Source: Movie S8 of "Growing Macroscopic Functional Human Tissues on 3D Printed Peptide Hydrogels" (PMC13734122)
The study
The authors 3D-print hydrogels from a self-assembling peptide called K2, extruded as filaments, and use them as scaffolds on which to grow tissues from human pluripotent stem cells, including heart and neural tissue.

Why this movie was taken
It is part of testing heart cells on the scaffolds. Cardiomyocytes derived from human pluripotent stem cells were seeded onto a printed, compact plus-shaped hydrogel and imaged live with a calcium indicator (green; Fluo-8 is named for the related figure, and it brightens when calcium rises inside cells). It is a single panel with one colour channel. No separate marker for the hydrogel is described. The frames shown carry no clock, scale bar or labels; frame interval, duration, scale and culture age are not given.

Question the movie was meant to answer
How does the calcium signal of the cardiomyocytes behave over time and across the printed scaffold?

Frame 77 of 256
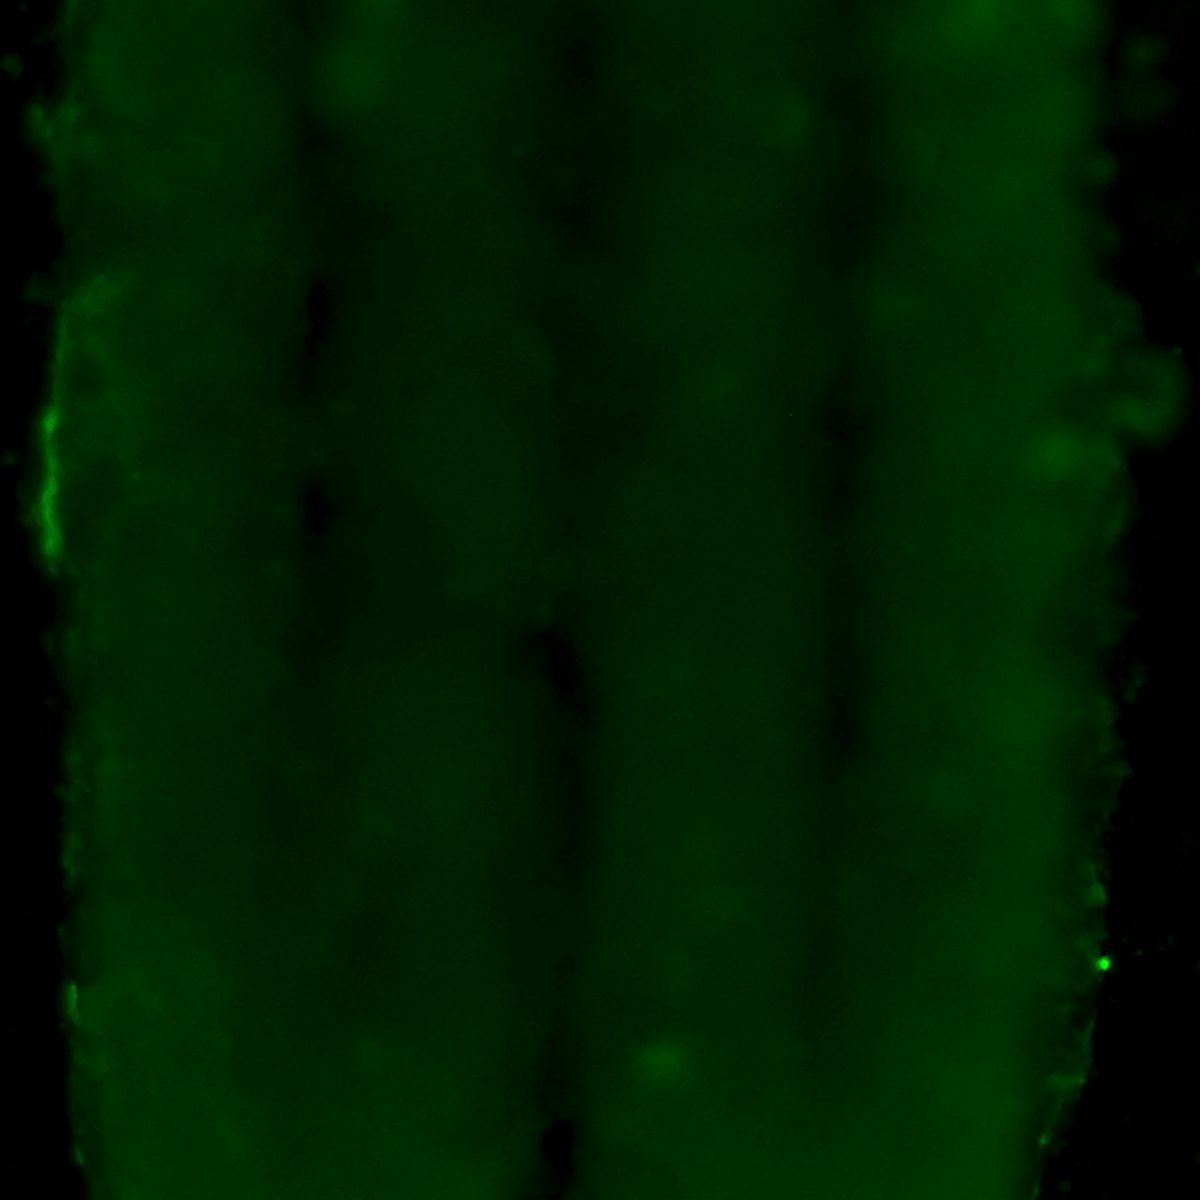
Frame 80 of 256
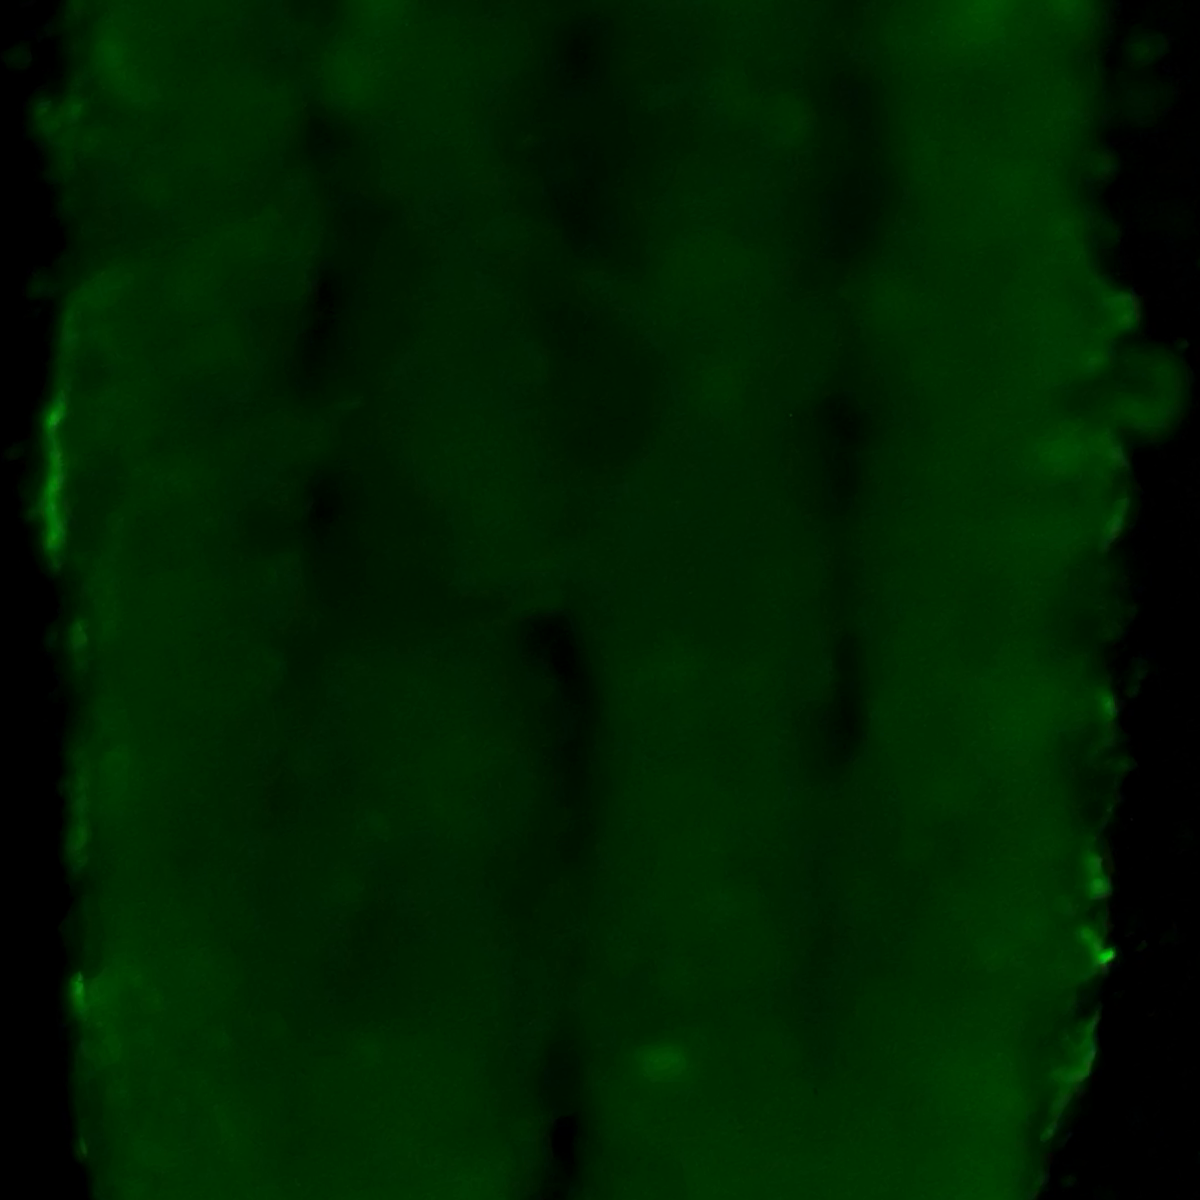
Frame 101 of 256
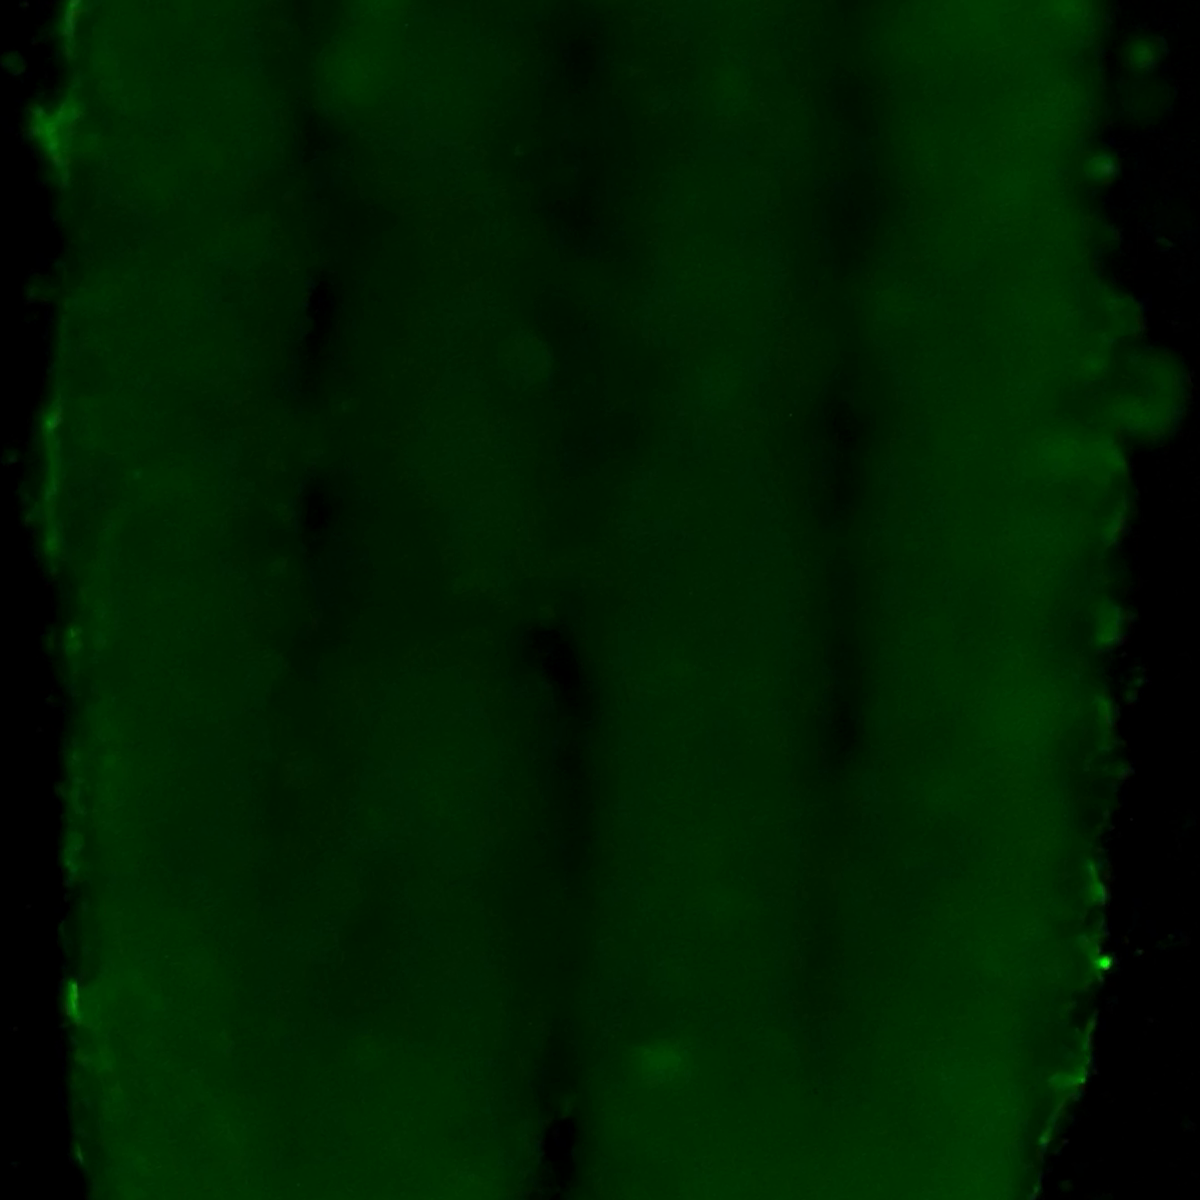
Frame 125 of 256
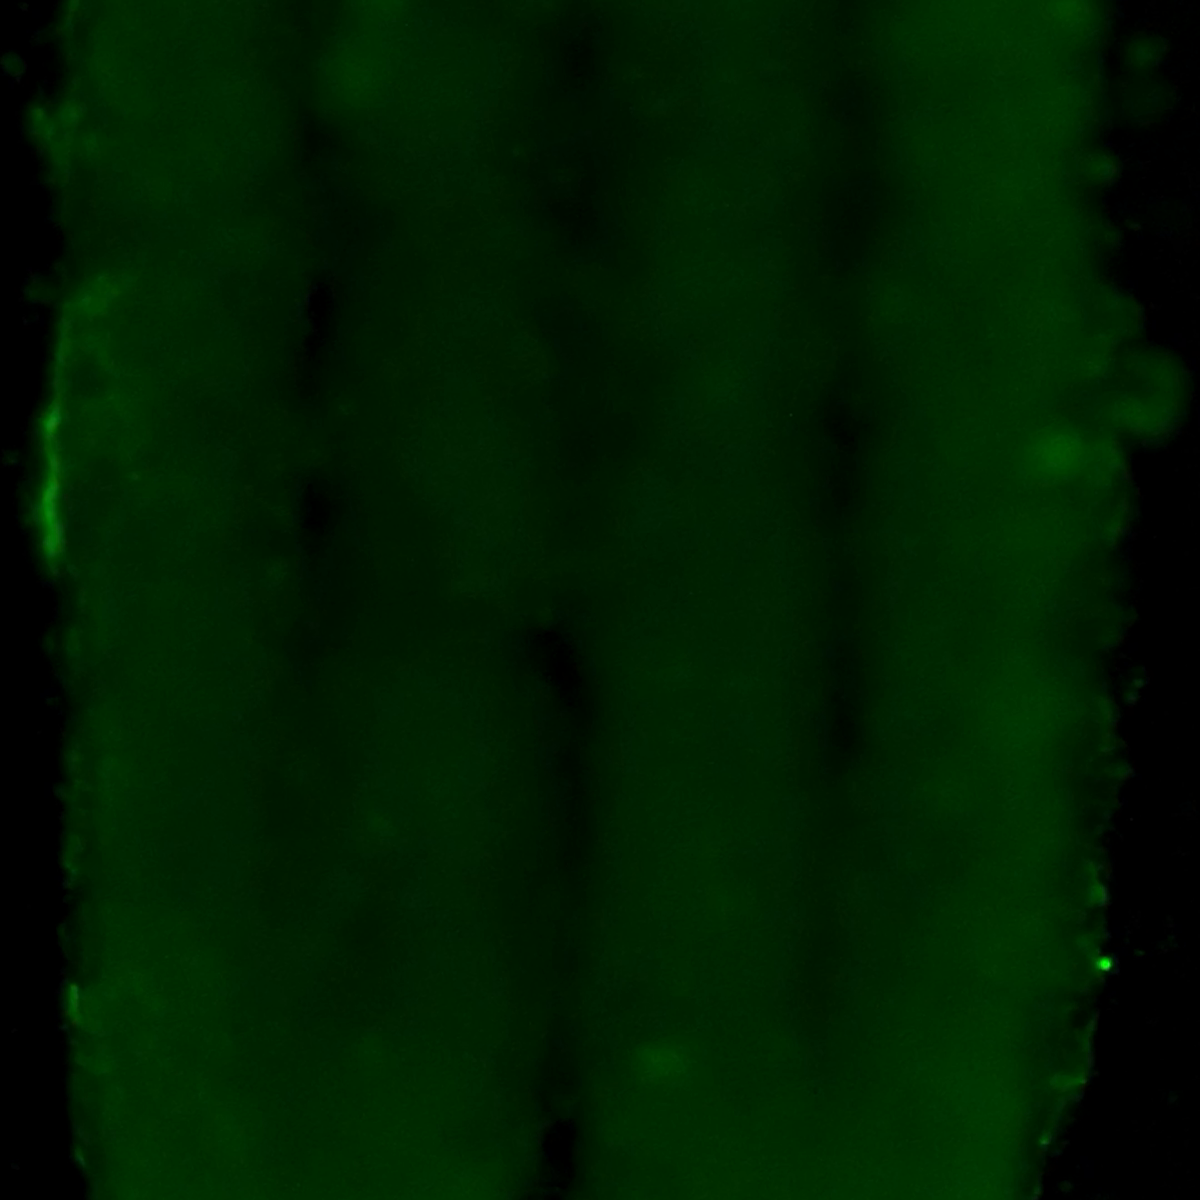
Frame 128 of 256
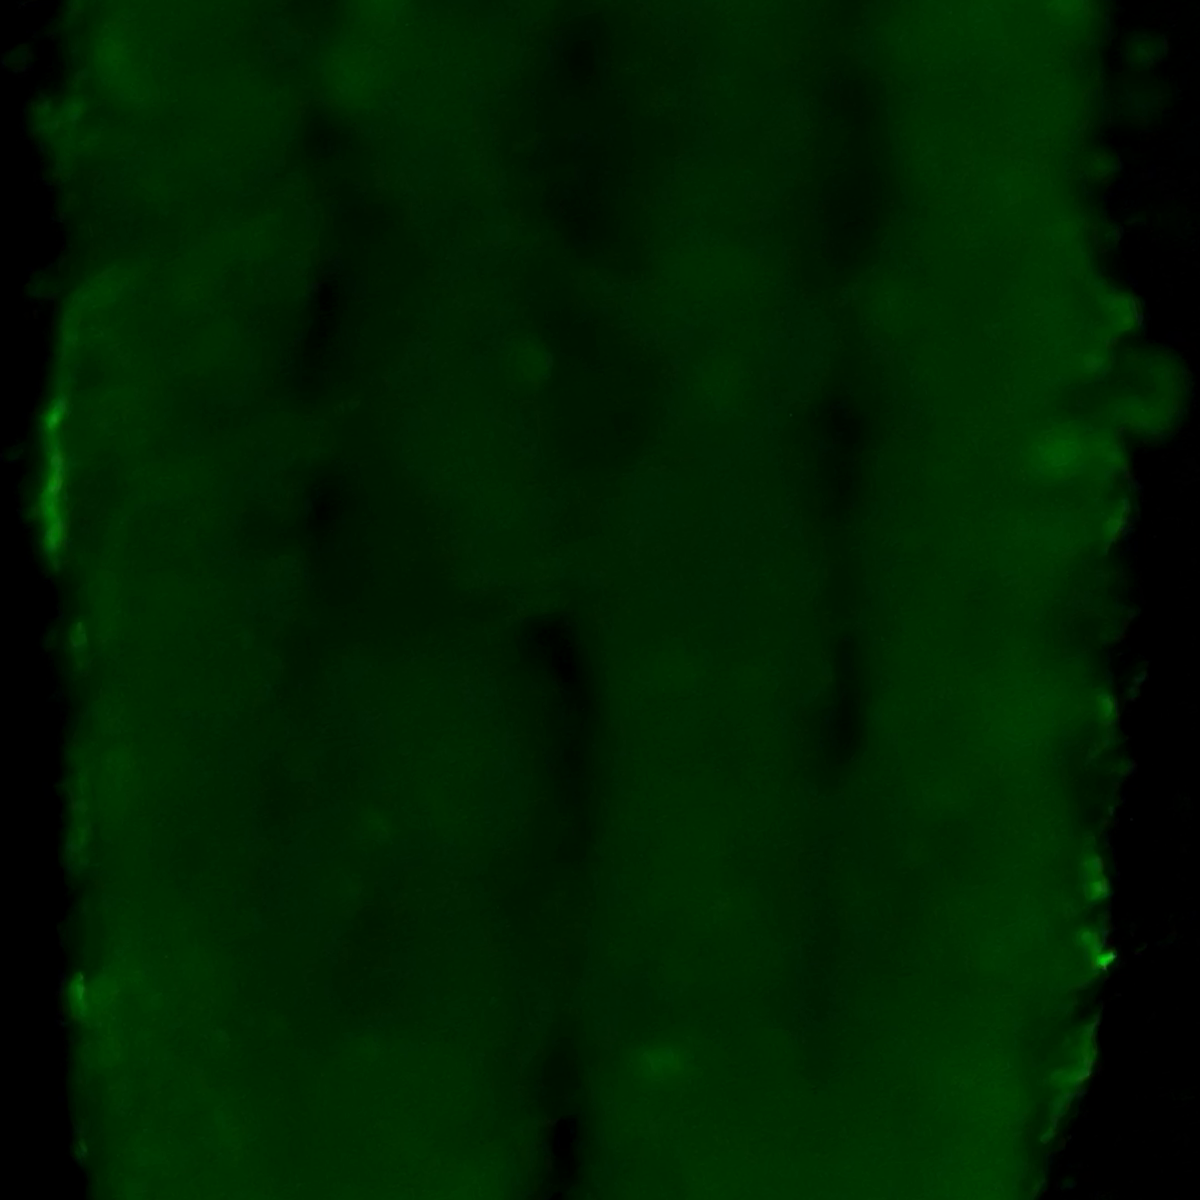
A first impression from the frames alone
The third print-wide beat looks premature and is followed by a compensatory pause, so the network's clock may not have been reset. Frames: the notes put print-wide onsets near 25, 80, 128, 188 and 242, giving intervals of about 55, 48, 60 and 54. The short and long intervals sum to 108, which is twice 54, so only the third beat leaves an even schedule (it comes about 6 frames early) and the fourth returns to it. The notes read the lag behind the strip (7, 12, 11, 25, 29) as a general widening. Two fixed clocks at about 49 and 54 frames would give roughly 7, 12, 17, 23 and 28, so again only the third beat is out of place. Established: in heart muscle, a premature beat that does not reset the leading pacemaker is followed by a pause that restores the original timing. Inference: the third beat may have been triggered from elsewhere, possibly by the strip, which fired about 11 frames before, while a protected pacemaker in the print kept time. Strip firing at nearly the same point of the print's cycle was followed by a 48-frame interval once (beat 3) and a 60-frame interval once (beat 4), so any triggering is close to all-or-none. With five beats and a picture renewed about every four frames, chance jitter remains possible.

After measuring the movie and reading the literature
One early heartbeat, then a matching long wait
In one five-beat recording of lab-grown human heart cells on a printed gel, one beat came about a tenth of a cycle early and the next fell back on schedule, but it spread in the same order as the others, and one such event cannot show why it happened.

The cause of this early beat cannot be tested here: there is 1 early beat among 5, in 1 movie, and no stimulation. What can be tested is whether it was early, where it spread from, and whether the neighbouring strip explains it.

It was early. Half-rise times give intervals of 55, 47, 61 and 54 frames; against a clock set by the other four beats, beat 3 comes 6.7 frames too soon, or 5 to 8 by other methods. The file is a screen recording holding 61 distinct pictures, so timing faults were the first suspicion. Counting pictures gives the same pattern, simulated sampling of even beats almost never does, and a strip on the left edge, beating by itself in the same pictures, stays regular at 49, 49, 47 and 50 frames. One measurement goes the other way: using only the pictures that bracket each onset, an even schedule fits with one frame of slack.

Beat 3 spread like the rest. All 5 beats fill the print in nearly the same direction, top first, and beat 3 resembles the others (0.81) as closely as they resemble each other. Synthetic beats from the strip, left, right, or bottom score 0.25 or lower, so the comparison could have shown a wholly different origin; a small added contribution would escape it. The strip also fired at nearly the same point of the print's cycle before the short interval (0.69) and before the long one (0.68). A strip trigger is unlikely, though two trials cannot exclude an unreliable junction.

Was a protected clock left unreset? Independent intervals with this spread produce the pattern in 8.5% of simulations, but match the observed evenness of the other four beats in only 0.9%; a steady clock with one early beat does so in 31%. That favours a steady driver, chosen after the fact. It does not show a second trigger: the same driver reaching the tissue early once looks identical. Published stem-cell heart intervals, and this paper's contraction movie, tend to follow their neighbours instead of compensating.

The pattern appears in 0 of 3 other usable movies. The paper reports only periodic oscillations for this recording and plots the curved print; that figure's image was not available to me. The nearest study opened measured phase resetting in human stem-cell heart spheroids with imposed stimuli.

I conclude that one early, compensated beat is real, that the strip is unlikely to have caused it, and that ordinary variation of the usual driver remains the leading account.

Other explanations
1. A separate trigger fired beat 3 while a protected pacemaker kept time (the reader's view without the strip): about 20%. For: short plus long is 108.7 frames against 2 x 54.3; a steady clock with one early beat fits better than independent intervals. Against: no different entry order, so the trigger would have to enter by the usual route; 1 event; timing cannot separate it from an early exit. Calcium duration (beat 3 12.8 frames; beats 1, 2 and 4 14.5-15.5; beat 5 12.6, running into the focus change) and amplitude decide nothing.

2. The strip triggered beat 3: about 4%. For: it fired 9.8 frames earlier. Against: it fired at phase 0.69 before the 47-frame interval and 0.68 before the 61-frame interval (1 short, 1 long), and a similar lead (11.3) preceded the on-time beat 2; strip-origin spread scores -0.14. An all-or-none or failing junction is not excluded by two trials.

3. Recording-time artefact: about 7%. For: irregular renewal with an 8-frame gap at 159-167 and the bracket test. Against: strip regularity, picture counts, simulation.

4. Slow rate drift: about 4%. Against: 47, 61, 53.5 reverses direction twice; a quadratic schedule does fit the loose brackets.

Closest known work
Nearest: PMC12900431 (opened, passages): phase response curves of hiPSC-cardiomyocyte spheroids and modulated parasystole. Same: human stem-cell heart oscillators, competing rhythms, effect of a stimulus on the next beat. Differs: imposed light stimuli, voltage dye at 206 fps, patient records.

PMC4452796 (opened, passages): rat cardiomyocyte monolayers on soft substrate have more variable intervals, pauses and several activation sites. Same: spontaneous irregular beating, calcium mapping. Differs: species, PDMS, many samples.

PMC6773847 (opened, passages): hESC and hiPSC clusters, mean CV 2.0% and 3.0%. Same: cell type. Differs: electrodes, clusters.

PMC6403385 (opened, passages): hiPSC aggregate intervals correlate positively with the next. Differs: here short then long.

PMC8178324 (search summary only): synchronised intervals in clusters. PMC1853135: could not be opened.

Left as new: only one spontaneous short-long pair on a printed peptide scaffold. Not found in seven searches, which is weak evidence.

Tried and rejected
Splice or stalled playback: not supported. Sampling error alone: not supported, with the bracket test as the exception. Different origin within the field: not seen, and the test was shown able to detect wholly different origins, not a 25% contribution. Strip trigger: not supported. Duration and amplitude as signs of prematurity: inconclusive. Repeat in S9, S7, S5: none. S6: unusable. Fig. 2 image: unavailable. Phase-interval curve and pacing: cannot be run on five beats.

